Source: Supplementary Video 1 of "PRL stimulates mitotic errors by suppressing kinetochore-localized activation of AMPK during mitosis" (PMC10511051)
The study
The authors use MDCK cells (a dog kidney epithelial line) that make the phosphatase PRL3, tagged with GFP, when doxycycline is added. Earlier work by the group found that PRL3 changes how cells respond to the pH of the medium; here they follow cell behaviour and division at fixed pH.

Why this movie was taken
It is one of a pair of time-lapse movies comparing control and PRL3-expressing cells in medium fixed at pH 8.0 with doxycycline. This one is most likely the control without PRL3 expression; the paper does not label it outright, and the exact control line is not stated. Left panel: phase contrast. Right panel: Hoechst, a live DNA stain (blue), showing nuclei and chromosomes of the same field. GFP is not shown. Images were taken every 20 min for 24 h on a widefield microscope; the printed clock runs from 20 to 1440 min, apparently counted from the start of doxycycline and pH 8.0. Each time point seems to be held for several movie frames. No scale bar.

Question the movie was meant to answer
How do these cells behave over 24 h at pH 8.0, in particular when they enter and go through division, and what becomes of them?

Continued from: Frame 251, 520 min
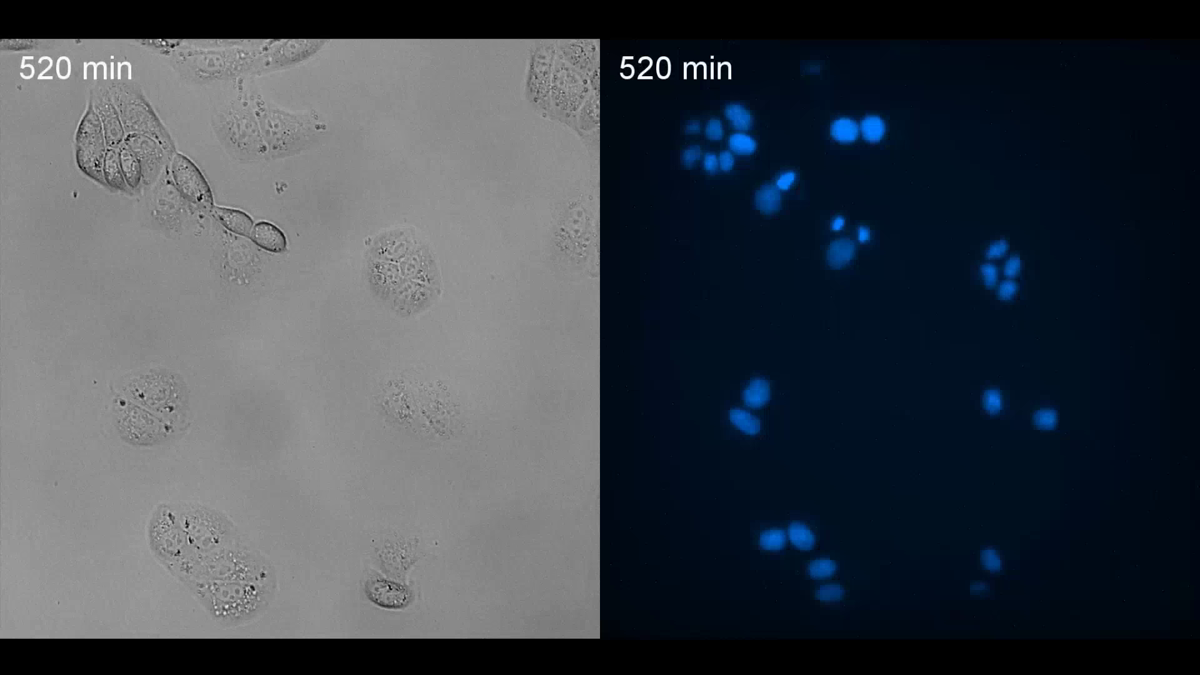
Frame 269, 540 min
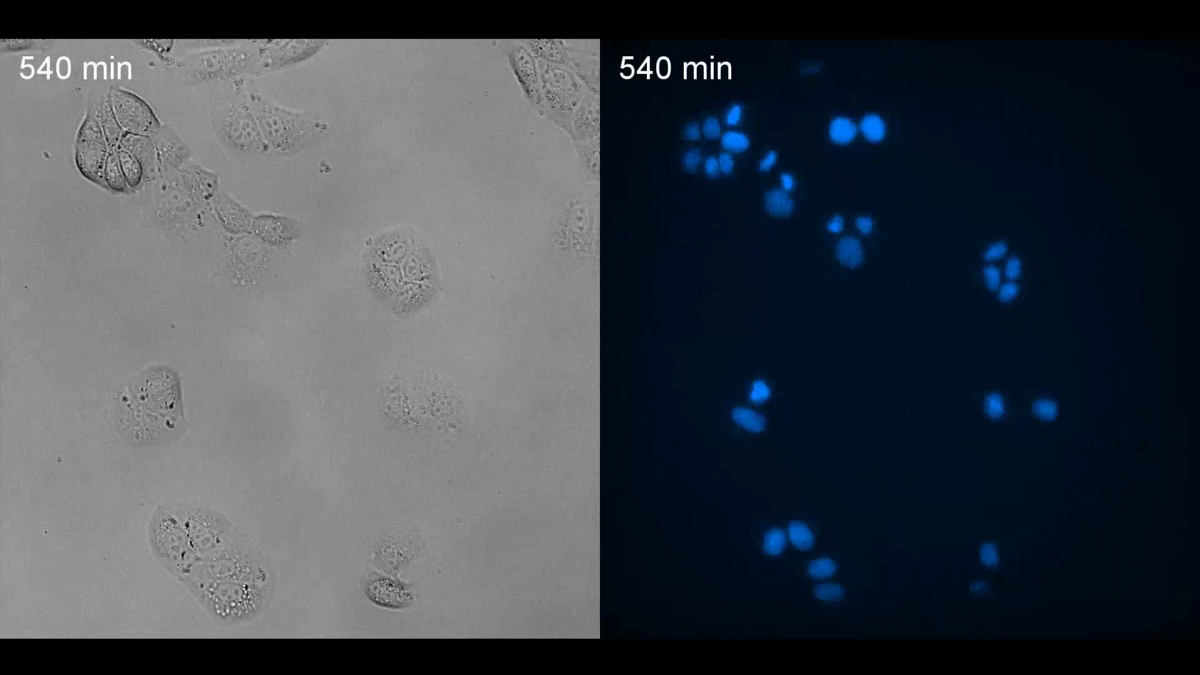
The neighbour farther up the colony completes the eighth division at pH 8.0: its metaphase bar at 520 min is now two compact chromatin masses, lying along the former ellipse's long axis as the plate predicted. Its daughters have already lost their refractile, rounded form and flattened against the colony, so anaphase, most of furrowing and early re-spreading fit within 20 minutes. The side-arm daughters flatten too while their chromatin loosens, consistent with mitotic exit and nuclear re-formation.

Two more cells enter mitosis. In the colony tip, an oval nucleus condenses into a dense bar as its cell rounds, probably a metaphase plate. In the two-cell island at mid-height, the upper nucleus becomes compact, bright and lobed while its cell draws in beside its flat neighbour, suggesting prometaphase; it remains attached.

The lowest cell's refractile daughter has still not spread, about three hours after division, although its sister has, so slow spreading is not general here.

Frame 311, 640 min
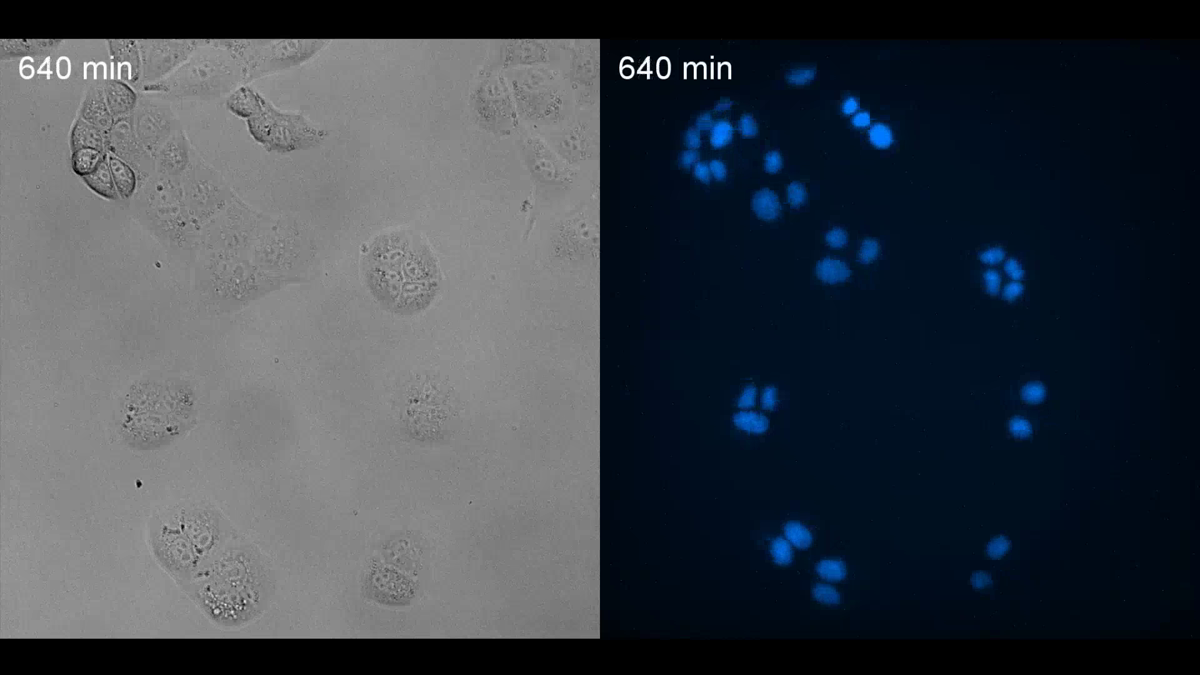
Three more cells finish mitosis at pH 8.0, bringing completed divisions to eleven. The colony-tip cell's plate separates by 560 min. In the mid-height two-cell island, the lobed chromatin aligns into a bar by 560 and becomes two parallel masses by 580; the daughters then flatten into a three-cell island as their chromatin loosens. In the two-cell island near the colony's upper end, one nucleus is still a smooth oval at 600, but the cell is round with condensed chromatin at 620 and has two compact masses by 640, its daughters lined up with their undivided neighbour.

The lowest cell's refractile daughter finally spreads by 620–640 beside its sister, its nucleus clearer. It was alive and slow to re-adhere, so lasting damage now looks unlikely.

The mid-height single cell's daughters had drifted apart, but now circle each other and draw together, probably through renewed junctional pulling. A small tip cell rounds from 600 without obvious chromosome condensation, so its fate is open.

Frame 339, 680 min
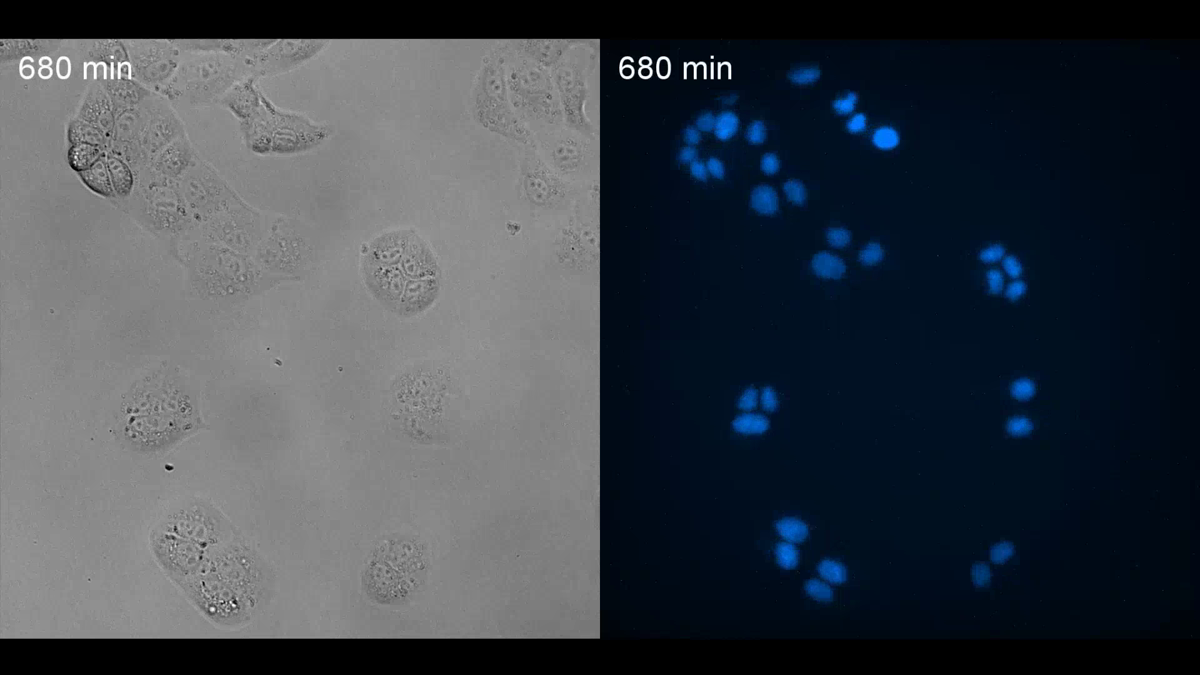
The newest daughters, in the island near the colony's upper end, are leaving mitosis and re-forming their place in the epithelium. The rounded outer daughter flattens by 680 min, stretching along the three-cell island, while its chromatin loosens into a larger, lobed nucleus. Its undivided neighbour keeps an unusually bright but smooth nucleus; this could mean replicated DNA or simply a compact nucleus, and it is not evidence of mitosis.

No other Hoechst-stained cell clearly enters mitosis over these 40 minutes, which probably reflects chance in a small, loosely synchronous population rather than a late pH 8.0 block. The cells instead rearrange: the lowest sisters' nuclei draw together within a more compact pair, and two paired nuclei in the neighbouring four-cell island swing around each other.

The small tip cell is still round and refractile after about 80 minutes, without a compact chromosome mass. Earlier mitoses finished faster, so crowding or weakened adhesion now seems likelier than division; without fragmented DNA, death is not established.

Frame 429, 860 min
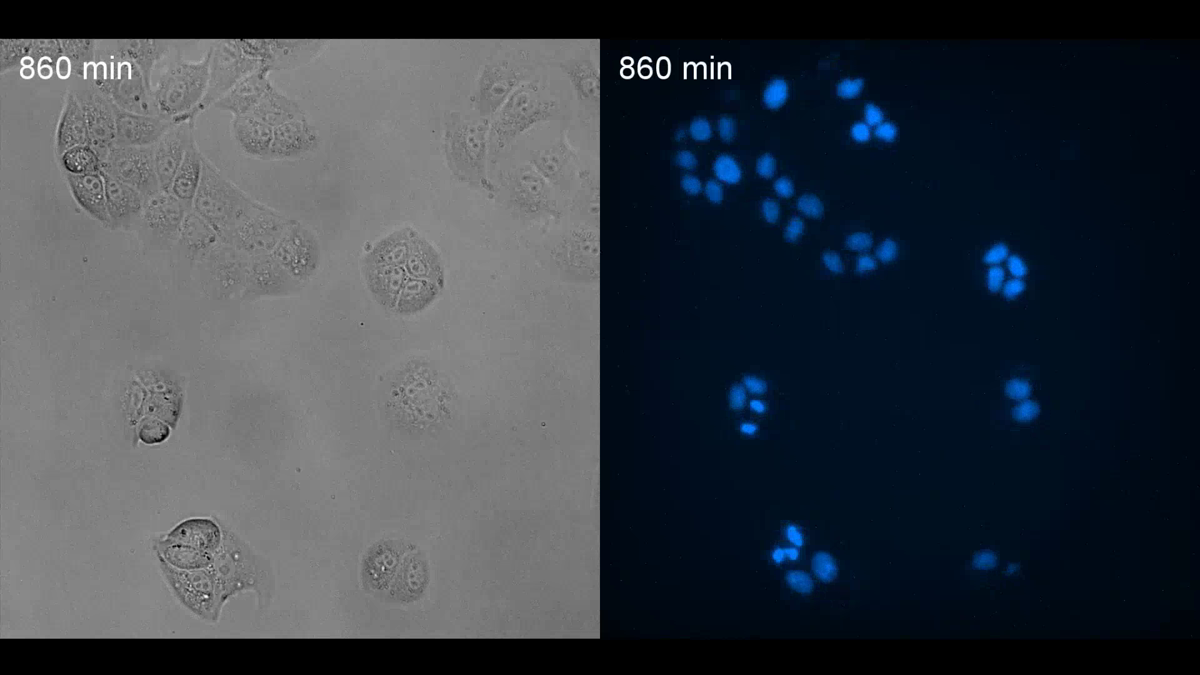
A second cluster of divisions passes through these islands at pH 8.0, mostly in cells that had not yet divided. Near the colony's upper end, the bright smooth nucleus condenses into a bar by 720 min and separates by 740, so its brightness probably reflected G2 DNA content or early condensation. At the colony's bend, a large nucleus becomes a dense bar at 800 and two masses by 820. Farther out, a mottled, condensing nucleus at 800 aligns into a plate by 820, gives parallel bars at 840 and loosening nuclei by 860. In the mid-height three-cell island, lobed chromatin at 820 becomes a plate at 840 and two masses by 860. That makes fifteen divisions. In the lower four-cell island, two neighbours are in mitosis together at 860: one shows two still-joined chromatin lobes, probably starting anaphase, and the one above it a dense bar.

Cells dividing this late were probably in G1 or S phase at the start, suggesting that pH 8.0 permits DNA replication too.

The small tip cell is still refractile after four hours, too long for a mitosis like the others. In the lowest pair, the sister that re-spread first keeps a full-sized nucleus in phase contrast but shows only a small faint Hoechst spot. It lies near the edge of the lit field, so weak excitation is likelier than nuclear shrinkage.

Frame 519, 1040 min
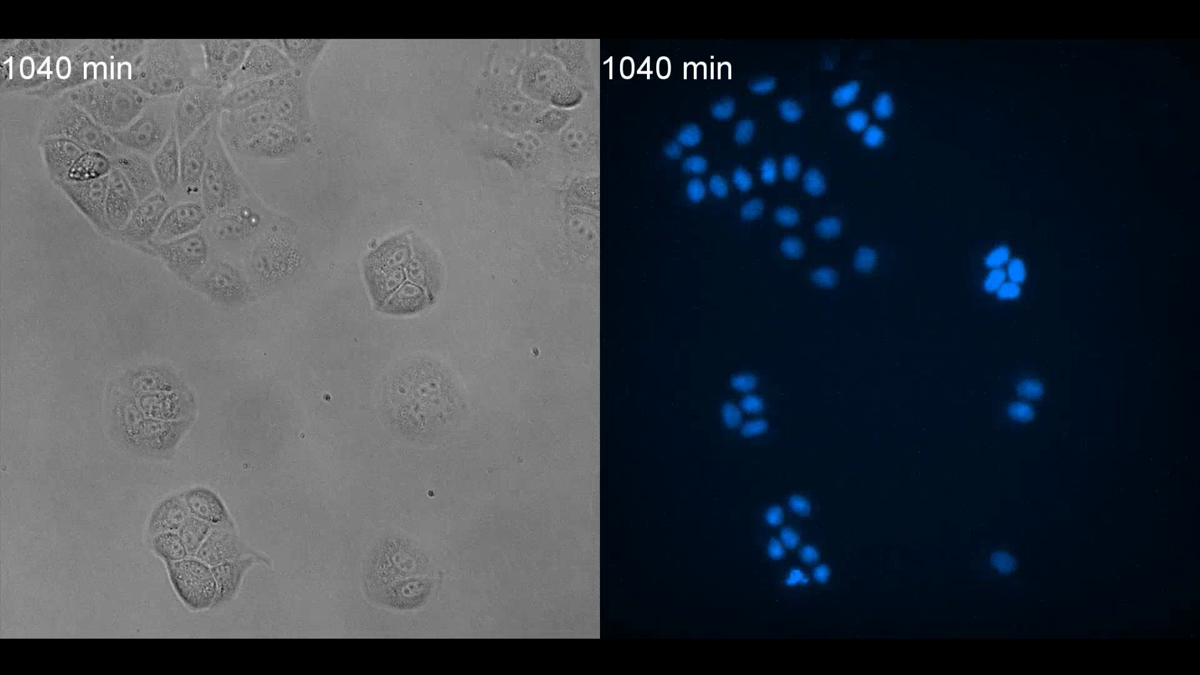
Division sweeps through the lower island, and the completed count at pH 8.0 rises to about nineteen. By 880 min both of its mitotic neighbours have separated their chromatin, giving four compact masses within one 20-minute interval; the outer cell condenses at 940 and separates by 960, and the last cell carries dense, lobed chromatin at 1040, probably prometaphase. Such clustering suggests shared ancestry and similar cell-cycle timing, perhaps helped by contact. The new daughters there and in the mid-height island flatten as their nuclei re-form.

In the colony, the large, bright nucleus, probably in G2, becomes compact by 960 and forms two masses by 980, whose chromatin then loosens. The outer colony nuclei spread apart while their cells stay joined, so the sheet broadens without scattering.

The small tip cell remains refractile, with bright vacuole-like inclusions, suggesting stress or weak adhesion rather than mitosis. The lowest pair shows only one clear Hoechst nucleus after 960, yet phase contrast still shows a full-sized nucleus in the other cell, so nuclear loss is unlikely.

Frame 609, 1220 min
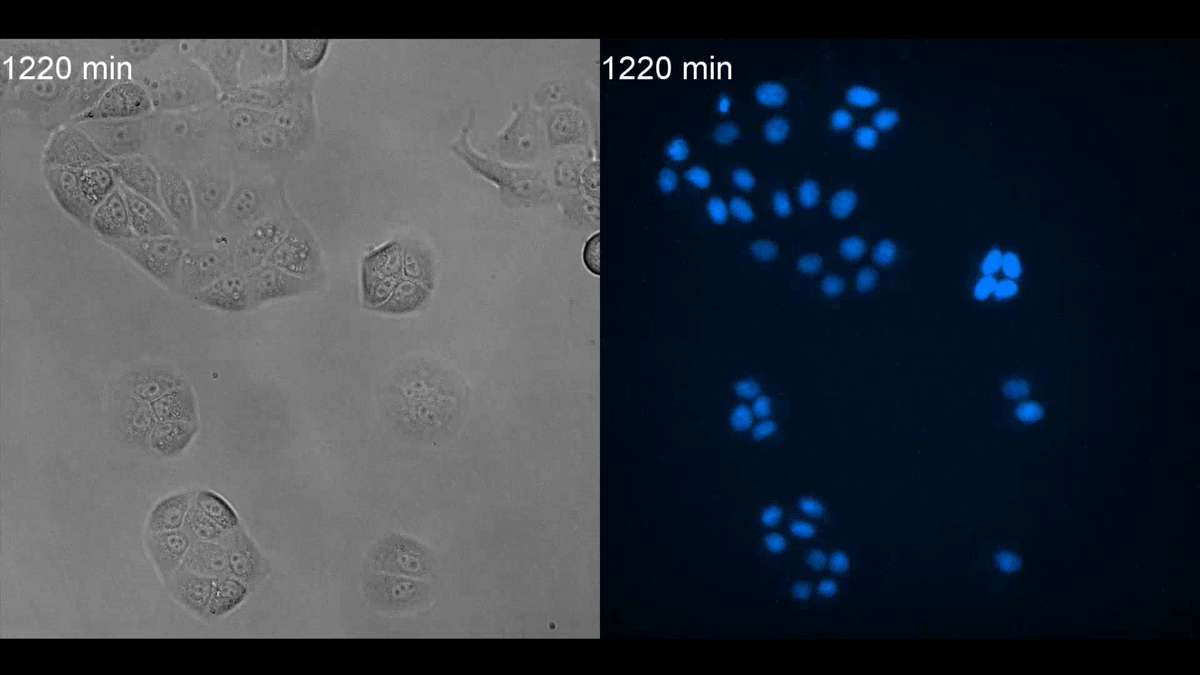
The lower island finishes its round of divisions. Its last mitotic cell aligns its dense chromatin into a plate by 1060 min, still holds it at 1080 and separates it by 1100, bringing completed divisions to about twenty at pH 8.0. All four cells of that island have now divided, giving eight smooth nuclei. From first visible condensation to separation this mitosis took 40 to 80 min, only slightly longer than the others if at all. The island's thin process retracts and its edge smooths, probably as spreading daughters rebuild junctional tension.

Mitotic entry continues. Near the colony's upper end, an oval nucleus at 1200 becomes a short bar by 1220 while its cell turns compact and elongated, suggesting metaphase. At the field's upper rim, where Hoechst is barely excited, another cell rounds at 1100 and is flat again by 1120, so it may also have divided.

The small tip cell loses its refractile outline and flattens among its neighbours with a clear round nucleus, arguing against death. Its bright inclusions remain clustered beside the nucleus, so whatever they are, they do not prevent re-spreading. In the lowest pair, both cells show a clear nucleus in phase contrast but only one in Hoechst. Nuclear loss is therefore unlikely; uneven dye retention or illumination may explain the gap.

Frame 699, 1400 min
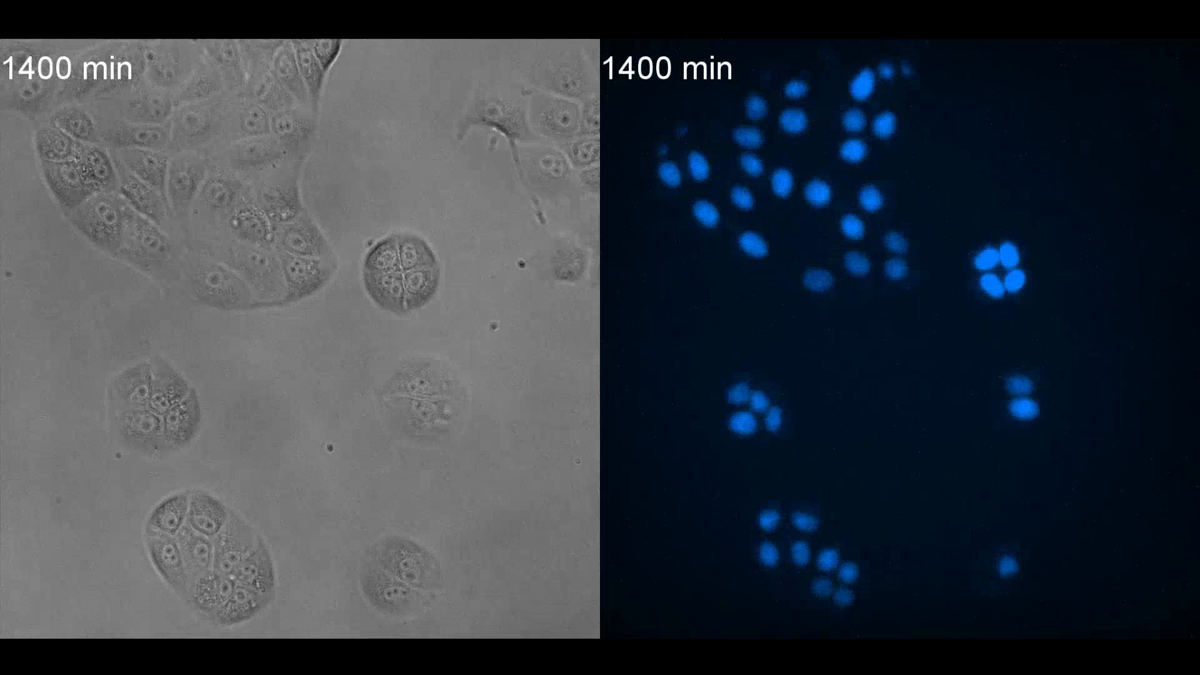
Division continues around the colony's upper end, bringing the completed count to about twenty-four at pH 8.0. The cell with the bar at 1220 min stays round to 1260 and is two adjoining daughters by 1280. A large tip cell rounds with a metaphase plate at 1240, has two chromatin masses by 1260, and its daughters flatten and re-form round nuclei with nucleoli. Nearby, one cell rounds from about 1220 and pinches in two by 1300, and another is round with dense chromatin at 1320 and two cells by 1340. These clustered mitoses show that cells can still enter and finish division after 20 hours.

The tip daughters' Hoechst signals shrink and fade from 1320, but phase contrast shows intact nuclei, so this is not pyknosis. They lie at the edge of the lit field, beyond which other nuclei also look unstained; the lowest pair's missing nucleus probably has the same cause.

Farther out, nuclei move as a group: a side-by-side pair becomes stacked and another pair swings inward, while the cells stay joined. This resembles the collective motion of other epithelial sheets, probably actomyosin pulling through junctions. The compact, brightly stained four-cell island rounds into a disc around a cross of borders, probably minimizing its free edge under junctional tension.

In the separate cluster, a cell stretches a long process that ends as a broken trail: local detachment, not general scattering.

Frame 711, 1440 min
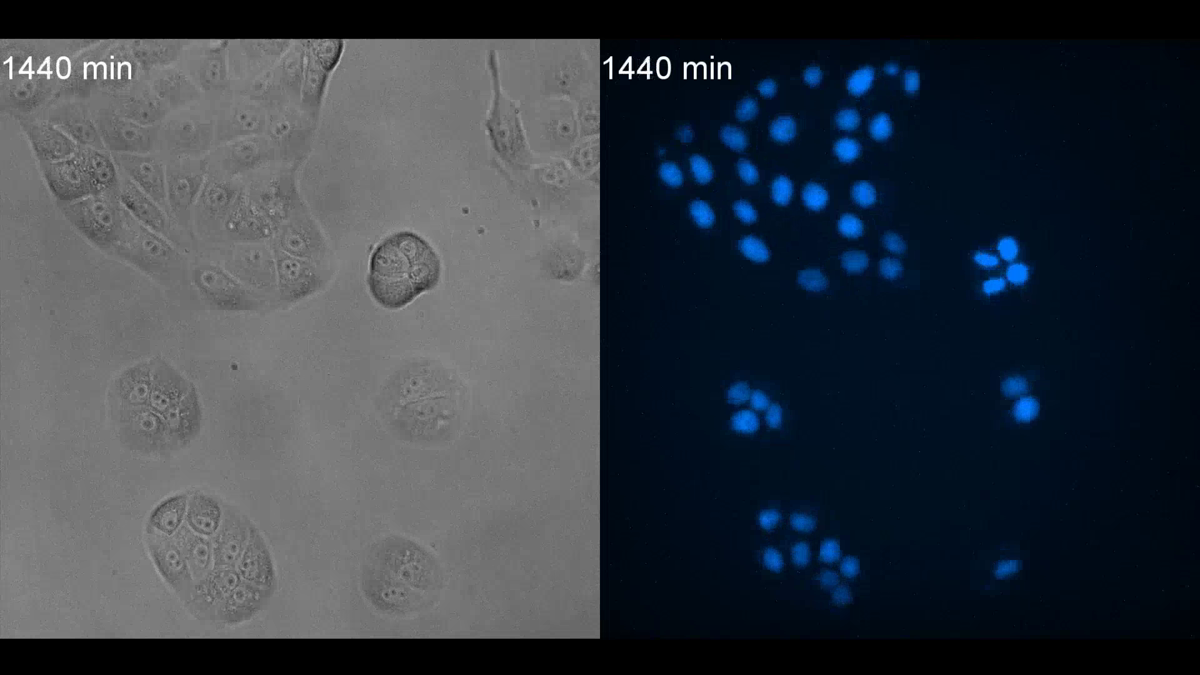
The four-cell island beside the colony begins a second round of division as the movie ends. Two adjacent cells enter mitosis almost together: one nucleus becomes notched at 1420 min, and by 1440 both are short, irregular bars, probably late prometaphase or metaphase. The island also contracts into a darker, more refractile mass with a bulging edge, consistent with mitotic rounding against its neighbours. No four-cell island existed at the start, so these cells were born during the movie; following their positions, they appear to be one from each sister pair, about 17 and 19 h old. They probably grew, replicated their DNA and re-entered mitosis at pH 8.0 in under a day. Their anaphase is not seen, so completed divisions stay at about twenty-four.

In the separate cluster, the cell with the long trailing process becomes a spindle extending the opposite way, so it is probably repolarizing, not dying. At the colony tip, one newborn daughter's faint Hoechst nucleus is now a larger oval, matching its intact nucleus in phase contrast.

Overall, these cells stay viable, cohesive and proliferative for 24 h at pH 8.0.

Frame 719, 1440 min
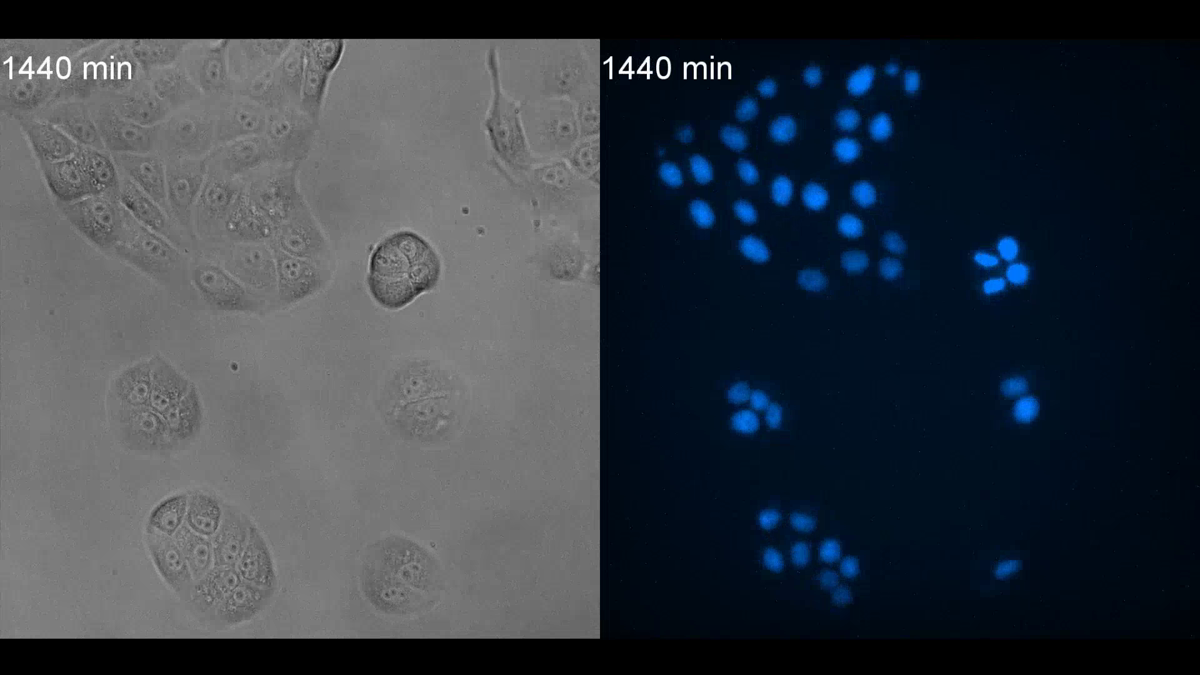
The cells do nothing new here, because the last time point, 1440 min, is simply being held. The two mitoses in the four-cell island therefore remain unfinished, and the lack of anaphase says nothing about a pH 8.0 arrest. The island still holds four Hoechst-stained bodies, two smooth and two bar-like, for its four cells, so the bars are more likely separate metaphase plates than the two halves of one anaphase.

About 45 Hoechst-stained bodies are now in view, against about 21 at the start, so the population has roughly doubled in a day. That is close to what about twenty-four divisions would add, although the match is only approximate because some nuclei lie outside the evenly lit field or moved into it.

These probable controls clearly proliferate at pH 8.0, but whether alkalinity slows their cycle needs a neutral-pH comparison, and PRL3's effect needs the paired movie.

